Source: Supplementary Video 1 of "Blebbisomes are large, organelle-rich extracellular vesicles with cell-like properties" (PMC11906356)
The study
The authors examine very large membrane-enclosed extracellular vesicles, micrometres across, released by cultured human and mouse cells. They ask how these vesicles form, what they contain, how they behave after release and how they compare with other types of extracellular vesicle.

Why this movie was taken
It is part of the basic description of the vesicles by live imaging. A single vesicle is shown in one panel by differential interference contrast (DIC), a transmitted-light method. There is no fluorescent marker; the bright and dark shading reflects gradients in optical path, not a labelled molecule or true height. No drug treatment is mentioned. The caption does not name the cell line; the study used several, including B16-F1 mouse melanoma, DKO-1 human colon cancer and MDA-MB-231 human breast cancer cells. The field is 20 µm × 20 µm. The movie covers 10 min in 121 frames, so about 5 s per frame if evenly spaced. No clock or labels are printed.

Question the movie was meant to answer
What do the surface, outline and position of such a vesicle do over several minutes, if anything?

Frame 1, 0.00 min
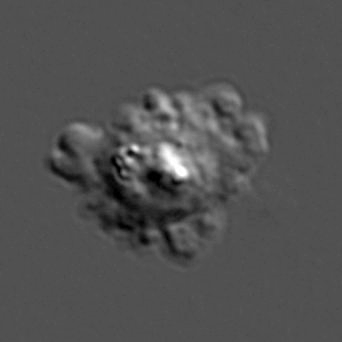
This is a cell fragment without a known nucleus: a very large extracellular vesicle, enclosed by plasma membrane and cut loose from its parent cell. It spans roughly 11–13 µm including its protrusions, which is closer to a small cell than to an exosome of about 0.1 µm. Its outline is covered in rounded lobes, mostly 1–3 µm wide, with the largest standing out on one flank. A passive membrane sac under tension should relax toward a smooth sphere, so this lobed shape suggests that something inside still shapes the membrane.

In whole cells, such lobes are typically blebs: actomyosin contraction raises internal pressure, the membrane detaches from its cortex and bulges with cytosol, then actin reassembles beneath it and myosin pulls it back. If the vesicle inherited cortex, myosin and an ATP supply, it could probably do the same. The strongly refractile body and cluster of granules near its centre indicate dense contents, possibly organelles or vacuoles, though DIC cannot identify them.

One frame cannot separate active blebs from fixed lobes, ruffles or apoptotic-type fragmentation. The movie tests this: cycling bulges over tens of seconds would imply a working, energy-using cortex, while frozen lobes or mere jiggling would suggest an inert remnant.

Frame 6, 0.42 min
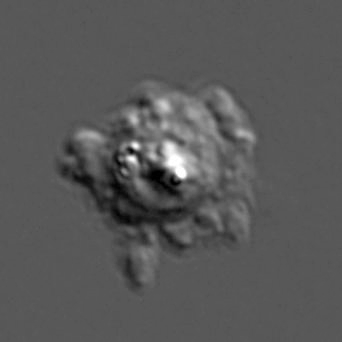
The vesicle is actively reshaping its surface, pushing out membrane in some places and drawing it back in others within 25 s. By about 10 s a rounded lobe has emerged on the lower right flank, and it persists. After about 15 s a second protrusion extends from the lower left margin, reaching 2–3 µm within about 10 s. It first looks blurred, so part of it may have swung into focus. Meanwhile the large lobe on the left flank shrinks more gradually and crumples at its tip, and the upper right lobes flatten toward the body.

The central refractile body and granules barely move, so drift or rotation of a rigid remnant cannot explain this. Quick outgrowth with slower, wrinkling retraction fits blebbing: pressure probably drives cytosol into weakly attached membrane, then a rebuilt actomyosin cortex pulls it in. That favours a working, ATP-supplied cortex, although no single lobe has yet completed a full cycle and DIC shows neither actin nor myosin.

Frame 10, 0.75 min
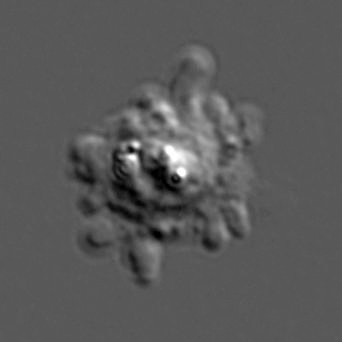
The vesicle starts a new round of blebbing at several separate sites, which strengthens the case that it still generates internal pressure. Bulges appear one after another: a small one beneath the left lobe by 0.50 min, one on the right flank from 0.58, and a large one at the top from 0.67. That last bleb reaches about 2.5 µm in 10 s, fastest at first. A rounded bulge about 2 µm wide then appears at the lower left within one 5 s step, though some of it may have risen into focus.

The new blebs are smooth and low in contrast, as expected if fluid cytosol fills membrane freshly detached from cortex, while the older left lobe keeps shrinking and stays wrinkled. Their scattered timing suggests local failures of membrane–cortex attachment rather than uniform osmotic swelling. The earlier lower left protrusion has stalled at nearly full length without clear retraction, so a complete cycle remains unproven.

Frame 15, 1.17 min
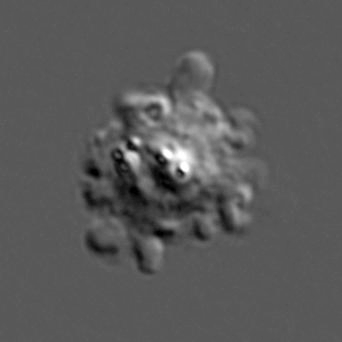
The vesicle now shifts from expanding its earlier blebs to stalling and beginning to retract them, while new ones start elsewhere. The large top bleb stops growing by about 0.83 min, holds, then shortens slightly by 1.17. The left lobe draws in until only small dark folds remain, and the upper right lobes merge into the body by about 1.00 min. The lower left protrusion also shortens and its tip rounds off, though part of this reflects a slight shift of the whole body.

Fast growth, a pause and slow retraction fit the known bleb sequence, in which actin rebuilds under bare membrane before myosin contracts it. The top bleb has now shown the beginnings of all three phases, but its retraction is far from complete.

New bulges on the right flank and a sharply outlined lobe at the upper left between 1.08 and 1.17 min suggest that pressure is still being generated. Changing focus may exaggerate the upper left lobe and the altered granule pattern.

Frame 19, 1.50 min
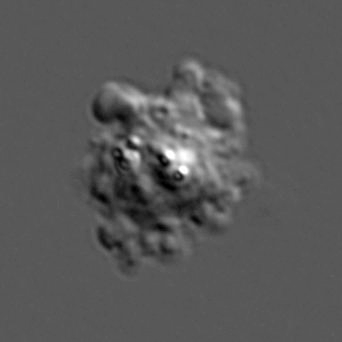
The vesicle now takes at least one bleb through almost its whole cycle, which the earlier notes lacked. The lower left protrusion, extended by about 0.42 min, shortens steadily and breaks into small folds by 1.42, a lifetime of about a minute. The rounded bulge beside it, which arose near 0.75, shrinks and crumples too. Wrinkling during withdrawal suggests that a rebuilt cortex is probably gathering excess membrane; simple pressure loss could also slacken a bleb, but new ones are still inflating.

The upper left lobe swells to about 2.5 µm wide within one 5 s step and then holds, so it was more than a focus effect. Another bleb appears beside the top one by 1.33 min and widens along that flank, while the top bleb narrows and loses only about 0.5 µm in 20 s. Neighbouring surface can therefore expand and contract at once, pointing to local control of cortex attachment. The granules stay nearly in place, suggesting that the interior is mechanically anchored or viscous.

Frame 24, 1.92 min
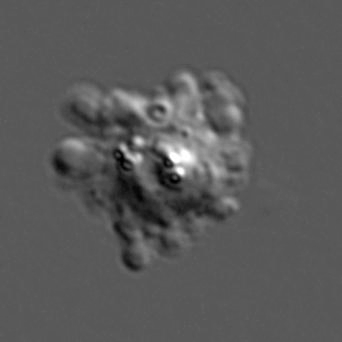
The vesicle is still blebbing vigorously at nearly 2 min, so its pressure source was not spent in the first round. A smooth bleb bursts from the left flank between 1.58 and 1.67 min, pushes the margin out by just over 2 µm by 1.75, then stalls, repeating the fast-growth-then-pause pattern. It arises where the surface was wrinkled, suggesting that even recently withdrawn cortex can detach or tear again. Just below it, the flank draws in by about 1 µm as the bleb fills, consistent with local contraction pushing cytosol outward, although DIC cannot trace that flow.

The upper left lobe holds for about 20 s, then by 1.92 a second bulge extends roughly 2 µm beyond its tip while the original lobe loses its rounded edge. In blebbing cells, a new bleb can break through the partly rebuilt cortex of an older one; that is probable here, though the bulge could emerge from underneath.

At the lower left, where two earlier blebs had crumpled, a new knob about 1 µm long fills between their remnants and is smooth and rounded by 1.67. That site, too, can reinflate within seconds of withdrawal.

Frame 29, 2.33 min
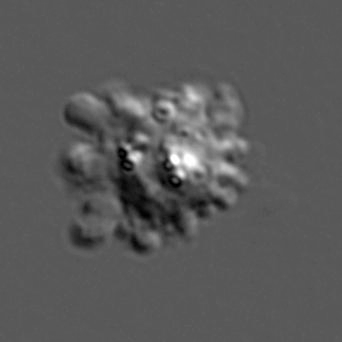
The vesicle fires another large bleb while older ones withdraw, so expansion and retraction remain coupled in time but separate in place. A bulge about 2.5 × 3 µm fills within one 5 s step, by 2.00 min, along the left flank that had just drawn inward, then holds its size. Contracted cortex probably tore or lost its membrane there, venting the pressure it helped build.

The left bleb, smooth at 1.92, becomes indented and loses roughly 0.5 µm by 2.33, so stiffening and retraction begin within about 30 s of its filling. The lower left knob shortens by about 1 µm and broadens, and the top bleb sinks by nearly 1 µm into a crumpled stub, bringing it close to a full cycle. The granules shift only about 0.2 µm, so whole-body drift cannot explain this.

The right flank gathers into narrow folds, perhaps surplus membrane over contracting cortex. The upper left bulge sharpens without clear growth, probably a focus change.

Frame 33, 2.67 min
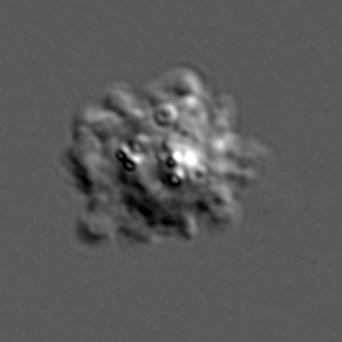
The vesicle reverses the state of several parts of its surface: folded margins inflate again, while rounded blebs collapse. A smooth bleb about 3 µm wide fills within one 5 s step, by 2.42 min, near where the top bleb had withdrawn to a stub. It raises the margin by roughly 1 µm and then holds, so the site can probably re-inflate soon after retracting.

The right flank likewise pushes out by about 1.3–1.7 µm, mostly between 2.42 and 2.58, with low-contrast membrane spreading beyond its folds. Those folds may supply membrane for a new bleb, and a smaller bulge follows at the lower right by 2.67.

Meanwhile the upper left bulge wrinkles by 2.50 and merges into the flank by 2.58, about 40 s after it appeared; its tip recedes by roughly 1 µm while the cleft beside it fills in. A rounded lobe on the lower margin crumples within 10 s. Focus may contribute to these changes, but the granules hold their places. Repeated inflation favours a continuing pressure source, probably actomyosin, over one-time swelling.

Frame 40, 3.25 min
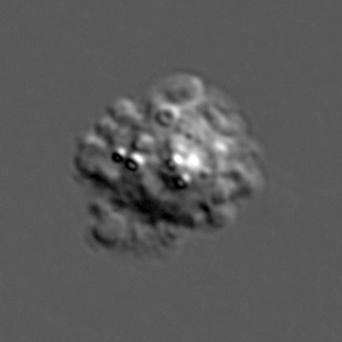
The vesicle now shows contraction along one flank while fresh blebs open elsewhere, so the surface is still cycling past 3 min. The left flank draws in gradually, by about 0.7 µm over 35 s, and the upper left margin breaks into a row of knobs roughly 1 µm wide, as expected where contracting cortex gathers excess membrane.

The lower left knob shrinks until 3.00 min, then a rounder bleb fills beside it by 3.08. Thin, rippled membrane creeps almost 1 µm outward along the lower margin. The right protrusion shortens slowly until 3.17; then, within one 5 s step, smooth membrane fills the notch beside the top bleb and the flank just below the old protrusion swells out by about 1.2 µm. Fresh detachment therefore begins beside surface that had been withdrawing for half a minute. Meanwhile the top bleb sinks about 0.4 µm.

The paired granules near the left flank rotate and separate slightly, mostly before 3.00, so the interior is deformable rather than rigid. Contraction or cytosol flow may move them, though neither is directly visible, and focus could alter their apparent spacing.

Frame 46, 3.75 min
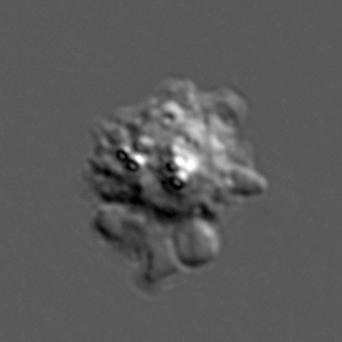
The vesicle contracts over much of its left side while inflating blebs at its lower margin and right side, a pairing that suggests pressure is being redirected to weak spots. The left flank draws in steadily by about 0.8 µm, and its row of knobs flattens into fine wrinkles. The outer granule of the left pair shifts inward by roughly 0.3 µm, suggesting that contraction also deforms the nearby interior.

A smooth bleb about 2.5 × 3 µm fills within one 5 s step, by 3.50 min, then holds and shortens only slightly by 3.75. Between 3.67 and 3.75, thin membrane bursts about 2 µm beyond the rippled lower margin, so those ripples probably held surplus membrane ready to unfold, although focus may affect their visibility.

On the right flank, the fresh swelling extends another 0.5 µm or so into a tapered finger by 3.33–3.42, then shortens slowly, perhaps because cortex rebuilds around it. Above it, the upper right bulge pushes out by about 1 µm by 3.42 and stands as a separate lobe while the top bleb lowers and crumples. The speed difference persists: filling takes seconds, withdrawal tens of seconds.

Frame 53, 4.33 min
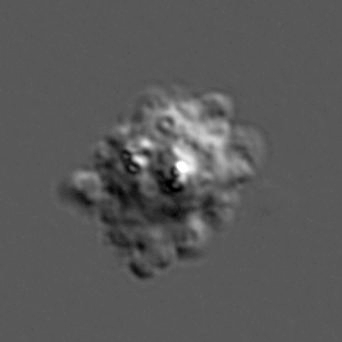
The vesicle collapses its lower blebs while opening new ones on both flanks, so contraction and inflation have again exchanged places past 4 min. The large smooth bleb on the lower margin shortens by about 0.6 µm, narrows and loses its round outline by 4.33, some 50 s after it filled. The lobe to its left crumples into small folds between 4.00 and 4.17, and the thin membrane beyond them draws back into rounded knobs. This is probably cortex rebuilding and pulling surplus membrane inward.

A smooth, low-contrast bleb appears in the notch above the right finger by 4.00 and reaches roughly 2 µm across by 4.17, while the finger shortens by about 0.8 µm. On the left flank, which had been drawing in for over a minute, another bleb emerges by 4.17 and extends nearly 2 µm by 4.33. That supports the idea that contracted cortex eventually tears or releases its membrane.

The granules largely stay in place; their altered sharpness points to a slight focus change, which cannot account for opposite movements around the margin.

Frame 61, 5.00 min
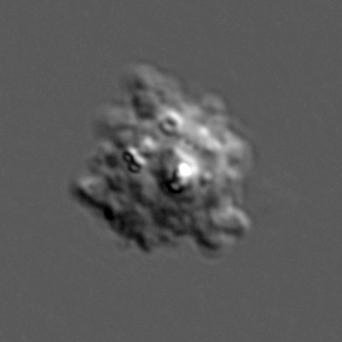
The vesicle contracts strongly along its lower and left margins while blebbing at the top and lower right, so its surface activity persists at 5 min. The lower margin retreats steadily by about 1.5 µm, absorbing its lobes into a row of dark folds, and the left bleb loses nearly 1 µm and its rounded tip. Rebuilt actomyosin cortex is probably gathering this membrane and raising the pressure that drives bleb growth elsewhere.

The top bleb grows in two steps: a narrow knob protrudes about 1 µm by 4.42 and stalls, then a broader bulge extends nearly another 1 µm between 4.75 and 4.92. A second rupture of partly rebuilt cortex is likely, though adjacent membrane may have detached instead. The lower right bleb fills to about 2 µm across by 4.58–4.67 and is flattening by 5.00, while thin membrane spreads along the upper left flank.

The central granules hardly move, so the outline is redistributing around a nearly stationary interior, with no clear sign of migration.

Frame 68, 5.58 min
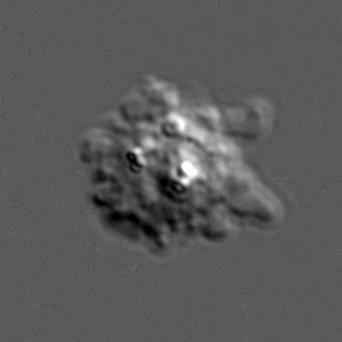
The vesicle vents its largest recent bulges from the right side while the opposite margin contracts, so its pressure source is still strong past 5.5 min. A smooth bleb bursts from the lower right flank between 5.17 and 5.33 min, extending that margin by about 2 µm, then holds its shape. A second opens at the upper right by 5.42 and reaches roughly 3 µm long by 5.50 before stalling. A curved boundary separates its base from its cap. This may mark a second release of membrane just beyond the first, though 5 s is probably too short for full cortex rebuilding.

Meanwhile the lower left tip withdraws gradually by about 1 µm and the top bleb sinks by nearly as much and crumples. This fits actomyosin contraction pushing cytosol across the vesicle, although DIC cannot show the flow. By 5.58 another rounded bleb fills on the upper left flank, so outflow is not confined to one side. The granules move only 0.2–0.3 µm, far less than the blebs.

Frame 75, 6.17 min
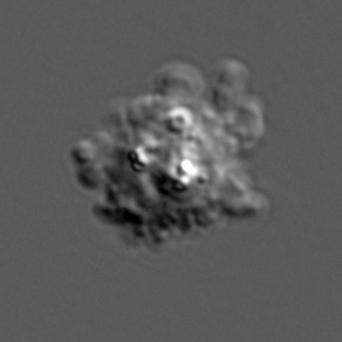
The vesicle swings its strongest blebbing to the top and upper right while its lower and right margins contract, so force generation persists past 6 min. As the old top bleb flattens, a smooth bleb about 3 µm wide fills beside it between 5.83 and 6.00 min, then holds its size. Another breaks out next to the upper right bleb by 6.08 and extends roughly 1 µm further by 6.17, while its older neighbour has shortened and rounded up. Partly rebuilt cortex probably gives way at or beside existing blebs, making these sites prone to repeated release.

Over the same interval, the lower right bleb loses almost 1 µm and narrows to a finger, and the lower margin gathers into small knobs, consistent with contraction supplying pressure. On the left, two rounded lobes form by 5.75 and persist.

The uppermost granule shifts about 0.5 µm toward the top, beginning before the new bleb appears; the central body barely moves. Local contraction or cytosol flow could carry it, but a focus change may contribute.

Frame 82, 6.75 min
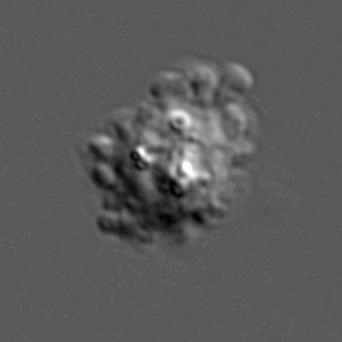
The vesicle pulls in its right-side finger and older blebs while releasing thin membrane around several of them, so detachment and recapture of membrane still alternate past 6.5 min. The lower right finger shortens fairly evenly, by about 1.5 µm over 35 s, and by 6.50 no longer stands out, because faint, smooth membrane also fills along the flank beside it. Its withdrawal rate, near 0.04 µm per second, resembles that of earlier blebs, as expected if the same cortical contraction recaptures protrusions of different shape. The top bleb wrinkles and narrows, and the left lobes draw in by roughly 1 µm.

A new bleb grows in the notch beside the top bleb from 6.50 and is well filled by 6.67, when a faint, smooth cap also spreads above it. By 6.75 similar low-contrast membrane extends past the shrunken right bleb and the left lobes. Fluid cytosol probably fills freshly detached membrane around partly rebuilt cortex, although these bulges may lie at another depth.

The uppermost granule stops moving despite this activity, so bleb filling does not necessarily drag nearby contents along.

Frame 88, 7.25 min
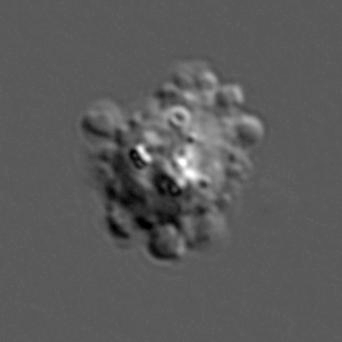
The vesicle opens four blebs around its margin in about half a minute while neighbouring surface contracts, so its pressure source and membrane reserve still work past 7 min. The faint membrane noted on the right flank gives way to a rounded bleb by 6.83, making real detachment there more likely than a focus effect. A second begins on the long-contracted lower margin at 6.92, fills to about 2 µm by 7.00, then holds. A third fills at the upper left in one 5 s step, by 7.08, and a low-contrast fourth appears at the lower right by 7.25.

Meanwhile the upper right bleb sinks about 1 µm and crumples, mostly after 7.00, and the left lobes shrink into folds. Rebuilt cortex is probably pulling them in, pushing cytosol toward weaker sites.

The central refractile body stays in place but gradually separates into two bright parts. Its contents may be deforming or turning under contraction, though a focus shift could contribute.

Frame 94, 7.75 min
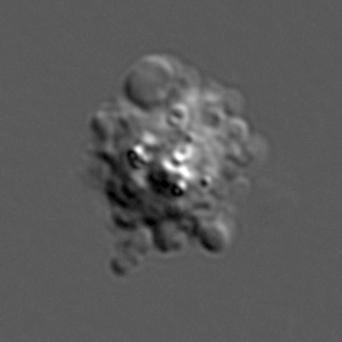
The vesicle releases its largest bleb in this stretch from the upper left surface, while several blebs from the last round are reeled in. The new bleb is absent at 7.58 min, about 2.5 µm wide by 7.67, and nearly 1 µm taller at 7.75, with a curved boundary inside its cap. Inflation this fast and smooth after more than 7 min suggests that pressure and spare membrane are still being replenished.

Just before it opens, the upper left bleb from 7.08 narrows and the lower margin bleb crumples, each within about a minute of forming, and the right bleb loses roughly 1 µm. Contraction there probably forces cytosol toward the weakest cortex. As the right bleb shrinks, a faint, smooth bleb opens just below it from 7.58 and is rounded by 7.75. The lower right bleb becomes sharply rounded by 7.33, so it is real. From the contracted lower left margin, a protrusion extends about 2 µm by 7.50, then holds as a chain of small knobs, perhaps because cortex quickly constricts it.

The central refractile body keeps dividing into separate bright parts without travelling, so its contents probably turn or deform locally, though a slow focus change could contribute.

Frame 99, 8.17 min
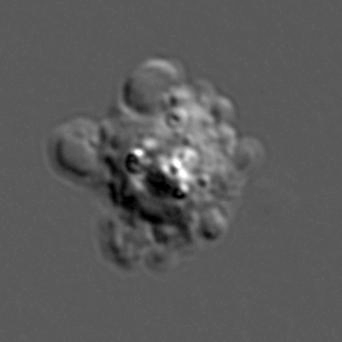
The vesicle releases one of its largest blebs so far, so even past 8 min it still has pressure and spare membrane to spend. The left flank, drawn into fine folds through 8.00 min, throws out a smooth bulge about 3 µm long and nearly 4 µm wide within one 5 s step. Its reach then barely changes while its cap rounds up. The folds probably supplied some of the membrane; a curved line inside the bleb may mark a second detachment, or overlapping membrane at another depth.

A smaller bleb opens beneath the lower margin by 7.92, and by 8.00 the knobbed lower left protrusion swells sideways into a broader lobe. Whatever constricted it therefore did not seal it off from further inflation. The lower right bleb meanwhile shortens by about 0.7 µm and the upper right margin draws in, consistent with contraction driving cytosol elsewhere.

The large top bleb holds nearly full size for about 25 s, so it has not yet been recaptured. The central body scarcely moves even as the left bleb erupts, suggesting that mainly fluid cytosol fills it.

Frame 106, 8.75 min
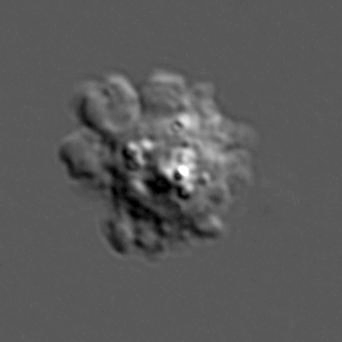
The vesicle begins recapturing its two largest recent blebs while opening another between them, so the bleb cycle still runs near 9 min. The top bleb, which had held its size, flattens and narrows from 8.33 min, losing about 0.8 µm in height. The left bleb draws in by a similar amount, mostly by 8.50, and turns from round to angular. Cortex rebuilt unevenly beneath the membrane probably produces these flat and kinked outlines.

The new bleb starts as a small bump at the top bleb's base by 8.33 and becomes a smooth finger, roughly 3 µm long, within the next 5 s step. Its tip soon sinks by about 0.6 µm; then, from 8.67, the bleb widens sideways to nearly 4 µm by 8.75. A partly rebuilt cortex at its tip may deflect a second release to its flank. On the right, the old bleb gives way to two faint lobes, perhaps at different depths.

The uppermost granule moves inward by roughly 0.3–0.4 µm as the top bleb sinks. The left granules separate within one 5 s step, through local movement or a focus change.

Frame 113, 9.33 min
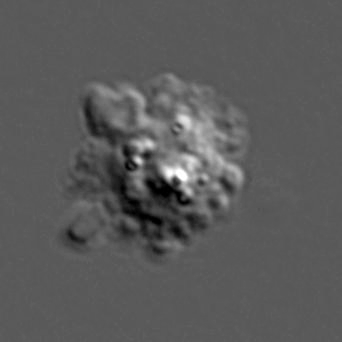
The vesicle releases one more large bleb while recapturing those from the last round, so the cycle still runs past 9 min. A smooth bulge nearly 3 µm long opens on the lower left flank between 9.00 and 9.17 min, beyond the shrinking lower left knob, then holds. Beforehand, the lower left margin and the left bleb draw inward; the latter loses roughly 0.7 µm and fades into folds by 9.33. Local contraction probably raised pressure there until weakened cortex gave way, although DIC shows no flow.

On the right, a small round bleb forms by 8.83, then flattens toward the body. The top bleb crumples, and the paired upper left blebs shrink by about 0.5–0.8 µm, leaving a shallow cleft. A smaller bulge emerges below by 9.33.

The central body's bright parts draw closer together again, so its earlier “dividing” was probably turning, deformation or a focus change rather than lasting separation.

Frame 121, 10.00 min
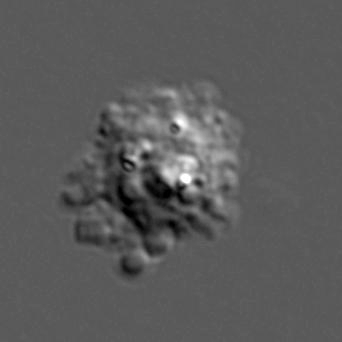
The vesicle is still blebbing when the movie ends, so whatever supplies its pressure has lasted 10 min without its parent cell. The small lower bulge rounds up by 9.42 min and fills to about 2 µm by 9.58–9.67. Between 9.75 and 9.92 it shortens while a second round bleb, about 1.5 µm wide, opens just beyond its flank. This probably marks another release beside partly rebuilt cortex, though it could come from neighbouring membrane.

Meanwhile the paired upper left blebs draw in by roughly 1 µm over 40 s and crumple into small knobs. The lower left bleb turns angular and loses about 0.7 µm, and the right flank flattens.

The central parts rearrange slightly, but the body stays nearly in place, so ten minutes of blebbing have produced no clear migration. Repeated fast filling and slow, wrinkled recapture make an inert remnant unlikely and favour a working actomyosin cortex. Its proteins and ATP supply remain untested here, and apoptotic-type blebbing, which also uses actomyosin, is not excluded.

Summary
The vesicle, a membrane-enclosed cell fragment, keeps remodelling its surface for 10 min after separation from its parent cell. Smooth blebs 1.5–4 µm wide fill within roughly 5–15 s, pause, then shrink and wrinkle over tens of seconds to about a minute. Early examples appear at 0.42–0.75 min. Large ones follow on the left flank at 1.67–2.00, the lower margin at 3.50, the right side at 5.33–5.50, the top at 6.00 and 7.67–7.75, and the left again by 8.08–8.17. A small one opens as late as 9.92. About 4–8 large outward bursts occur in every minute, without decline.

Expansion and withdrawal are clearly different processes: edge advances above 1 µm in 5 s are about 20 times as common as equally fast retreats. In whole blebbing cells, myosin pressurises the cytosol, membrane detaches or cortex tears, expansion takes about 10–30 s and rebuilt cortex withdraws the bulge over 1–2 min (PMC4632591); this vesicle runs somewhat faster. The same cycle probably runs here, but DIC shows neither proteins nor ATP use. The dense contents turn and shift slightly while staying near the centre, so mainly fluid cytosol seems to fill the blebs.

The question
The movie answers the descriptive question clearly for this one vesicle. Its surface blebs and retracts throughout. Its outline changes continually, with the longest axis varying between about 12 and 15 µm, but its projected area stays near 96 µm² (87–108) without progressive swelling or collapse. Its position hardly changes: both the outline's centre and the central body end within about 1 µm of their start. The frames at 0.00, 1.92, 4.33, 7.25 and 10.00 min show different lobes around nearly stationary contents. Filling is clearest at 2.00, 3.50 and 8.08; withdrawal at 4.33 and 6.17–6.75. A second vesicle, in Supplementary Video 2, also blebs for 15 min in place.

It answers only partly why this happens. Active contractility is the best explanation: anucleate fragments cut from Dictyostelium bleb vigorously and need myosin II to do so, and leukocyte fragments bleb too (PMC4552846). It is untested in this movie, and one focal plane can hide or exaggerate lobes. One or two vesicles cannot show how common this is.

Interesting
1. New blebs open mostly in hollows between existing lobes, where the edge lies about 0.35 µm inside its surroundings, more than random placement gives. Folded surface does bleb again (top, 2.42 min; left flank, 2.00 and 8.08), but blebs return to the same sector within 20–90 s no more often than chance. Chemotaxing Dictyostelium cells also prefer concave sites (PMC5532237), where membrane tension aids detachment; however, bursts are easier to detect in hollows, so confidence is moderate. Image membrane, actin and ezrin together in 3D and map bleb sites against curvature.

2. Contraction and inflation sometimes coincide on different flanks (4.33, 5.58), as shared pressure would predict. Across the whole movie, though, movements of different sectors are only faintly opposed, barely beyond chance, so largely independent local cycles explain most of it. Confidence in pressure coupling is low. Inhibit myosin locally and globally with blebbistatin and track cytosolic beads.

3. Ten minutes of blebbing produced no evident shedding or breakup, which suggests a sustained energy supply. Commentary on these vesicles reports polarised mitochondria and ATP synthesis inside them (PMC12540046). In Supplementary Video 7 a vehicle-treated vesicle is still changing shape late in 24 h, whereas one given the apoptosis inducer raptinal blebs hard for hours, then rounds up and fades at roughly 11 h. Vigorous blebbing alone therefore does not rule out apoptosis; persistence over a day argues more strongly. I am confident about persistence, but not about its source here. Measure ATP and mitochondrial potential, block each pathway, and test caspase activity, annexin V and dye exclusion over hours.

